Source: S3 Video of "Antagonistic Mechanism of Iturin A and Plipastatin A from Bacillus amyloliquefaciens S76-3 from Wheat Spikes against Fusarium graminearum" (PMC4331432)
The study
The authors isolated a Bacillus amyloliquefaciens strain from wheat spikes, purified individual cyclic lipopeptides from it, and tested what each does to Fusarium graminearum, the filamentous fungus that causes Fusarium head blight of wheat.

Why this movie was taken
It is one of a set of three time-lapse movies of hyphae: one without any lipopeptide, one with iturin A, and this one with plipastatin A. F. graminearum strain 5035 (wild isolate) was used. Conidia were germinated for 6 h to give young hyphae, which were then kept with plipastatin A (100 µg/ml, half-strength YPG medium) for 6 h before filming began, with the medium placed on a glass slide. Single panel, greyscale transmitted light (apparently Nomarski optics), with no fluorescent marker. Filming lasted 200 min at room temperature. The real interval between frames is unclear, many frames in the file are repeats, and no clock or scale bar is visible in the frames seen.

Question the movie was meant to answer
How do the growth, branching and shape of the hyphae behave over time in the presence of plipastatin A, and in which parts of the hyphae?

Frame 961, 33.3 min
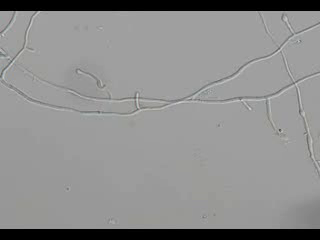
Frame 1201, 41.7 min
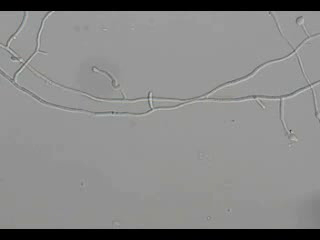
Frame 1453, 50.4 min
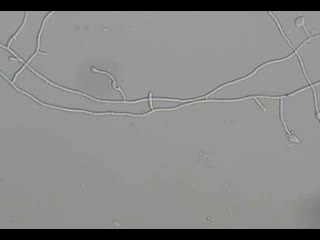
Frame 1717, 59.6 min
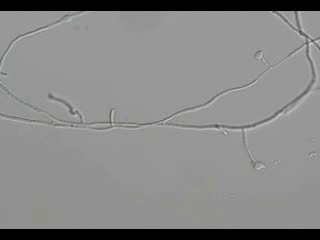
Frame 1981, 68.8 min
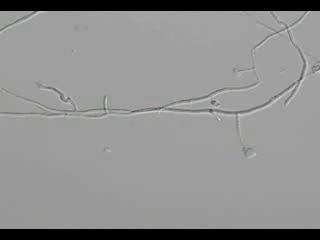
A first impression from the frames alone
A tip balloons, then a sharply bounded length of its parent hypha thins and later folds like a hinge at both ends. Seen: a rod-like lateral rounds up from about 20 min to about 2.5 hyphal widths at 52-54 min. The bulb then shrinks while the parent stretch beneath it becomes beaded and thin (55-59 min), with thick hypha on both sides. When the network shifts at 68.8 min, this stretch kinks at its two boundaries while the lower hypha bows smoothly. The kinks act as an unplanned mechanical test, independent of focus, that this segment is limp. Inference: failure began at or with the lateral tip, emptied one compartment and was stopped at septa. Hyphal walls usually shrink only modestly when turgor is lost, so an apparent halving probably includes loss of refractive contents or flattening, not elastic recoil alone. The background does not predict that swollen tip and parent compartment fail within minutes of each other while the next compartment stays intact.

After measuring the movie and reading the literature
One hyphal stretch thins beneath a swollen branch
In one Fusarium hypha kept with plipastatin A, the roughly 40-micrometre stretch of parent hypha at the base of a ballooned side branch turned beaded and thin over about five minutes while the hypha beyond two sharp ends stayed thick, and it later folded at those two ends; the same did not happen at four other swollen branches.

What cannot be tested comes first: this transmitted-light movie has no dye, septum marker or cytoplasmic marker, so rupture, septa and cell death stay inferred, and the event is single. Among five swollen side branches that could be scored, parent hypha thinned at one. At the large lower branch the stalk thinned but the parent kept its contrast (near/far 0.94-1.00 from 54.2 to 71.5 min, noisier before).

At that one branch the change is real. A rod-like lateral rounds up and is a ball by 51 min. The parent stretch at its base then becomes beaded and faint: contrast against both thick flanks falls from 0.52 (n=11 frames) to 0.43 (n=7) and to 0.28 (n=26) by 59.7 min, while beading doubles. The course flickers with focus and its clearest step coincides with a refocus, so I claim a loss over about five minutes, not a sudden one. No front leaves the branch base. Bulb shrinkage does not hold up: the diameter drops and returns with focus. Width falls only modestly; the loss is mostly contrast.

Two sharp, fixed ends bound about 40 um. When the network is displaced after 68.4 min, the hypha bends by 70-74 and 35-37 degrees there and little between, while the lower hypha bows smoothly, at most 21 degrees. The stretch stays thin to the end at new angles and focal planes, so focus is not the main cause.

The best account, about 70%, is one compartment emptied and contained by sealed septa. Vacuolation or withdrawal of cytoplasm is the main rival. The fold shows weak ends, not limpness along the length. Whether branch or compartment failed first is open. Drug cause is untested too: three to four minutes earlier the network jumped and a crossing hypha slid off close to the later left end.

The untreated movie has no ballooning or folding; the iturin movie has a thin, kinked stretch from its start, onset unseen. The paper describes swollen tips, vacuoles and membrane damage; its Fig 6 crops the stretch largely out, and S3 Fig shows conidia on plates. Lysis of single compartments with surviving neighbours is known, most closely for caspofungin on Aspergillus, and fengycin gives thin, ruptured F. graminearum hyphae in static images. What remains new is one filmed case with its fold. Propidium iodide, cytoplasmic GFP and a septum stain in an undisturbed chamber would decide it.

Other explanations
Alternatives to an emptied compartment:
1. Vacuolation or withdrawal of cytoplasm into neighbours without rupture, about 20%. For: beading, gradual course, no robust bulb shrinkage; the paper reports vacuolation. Against: permanence, folding at the ends.
2. Focus or tilt, about 4%. For: strong focus effects from 51 to 60 min. Against: persists over 130 min in many planes and orientations.
3. Other, about 6%.
Alternative triggers within an emptied compartment:
4. Mechanical disturbance, about 30%. For: the network jumped and the crossing steep hypha slid off at 50.4-50.7 min, and the left end of the stretch lies within about 2 px of that former crossing. Against: no crossing at the right end.
5. Compartment fails first and the lateral follows, about 35%; order not resolved.
6. Lateral fails first, about 35%. For: specks at 53.8 min, in one frame only.

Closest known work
Nearest: PMC12884456 (passages opened): live imaging of A. fumigatus under caspofungin with lysis of apical, subapical and basal compartments. Same: single compartments fail, neighbours survive and regrow. Differs: fungus, drug, fluorescent cytosol.
PMC11069582 (passages opened): echinocandins, derived from lipopeptides, lyse tip compartments of A. fumigatus; septal plugging confines lysis. Differs: apical compartments.
PMC5745230 (passages opened): Woronin bodies seal septa after wounding; general mechanism.
PMC8809332 (passages opened): septa promote survival of cell-wall stress in A. nidulans.
PMC6563212 (passages opened): fengycin on F. graminearum, SEM of thin, twisted, partly ruptured hyphae. Same fungus and lipopeptide family; static, no compartment limits in the passages read.
PMC3098242 and PMC5519613 (abstracts only): empty collapsed sections behind retraction septa; growth after a neighbour is cut.
Left as new: one filmed, sharply bounded thinning in F. graminearum with plipastatin A, and its folding at both ends.

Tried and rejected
Spread from the lateral base: no front resolved. Bulb shrinkage: seen early, reversed after refocusing, so dropped. Halved width: not supported, small index change. General rule that a ballooned lateral drains its parent: fails at 4 of 5; only the lower lateral was measured, the other three judged by eye. The 50-55 deg lower-hypha bend in a check was a tracing error, gone in a check. Dark curl at the upper hinge at about 158 min: regrowth or debris, undecided, not used. Bulb segmentation failed at 42-50 min. A jump to and from a very different frame at 171-191 was excluded.

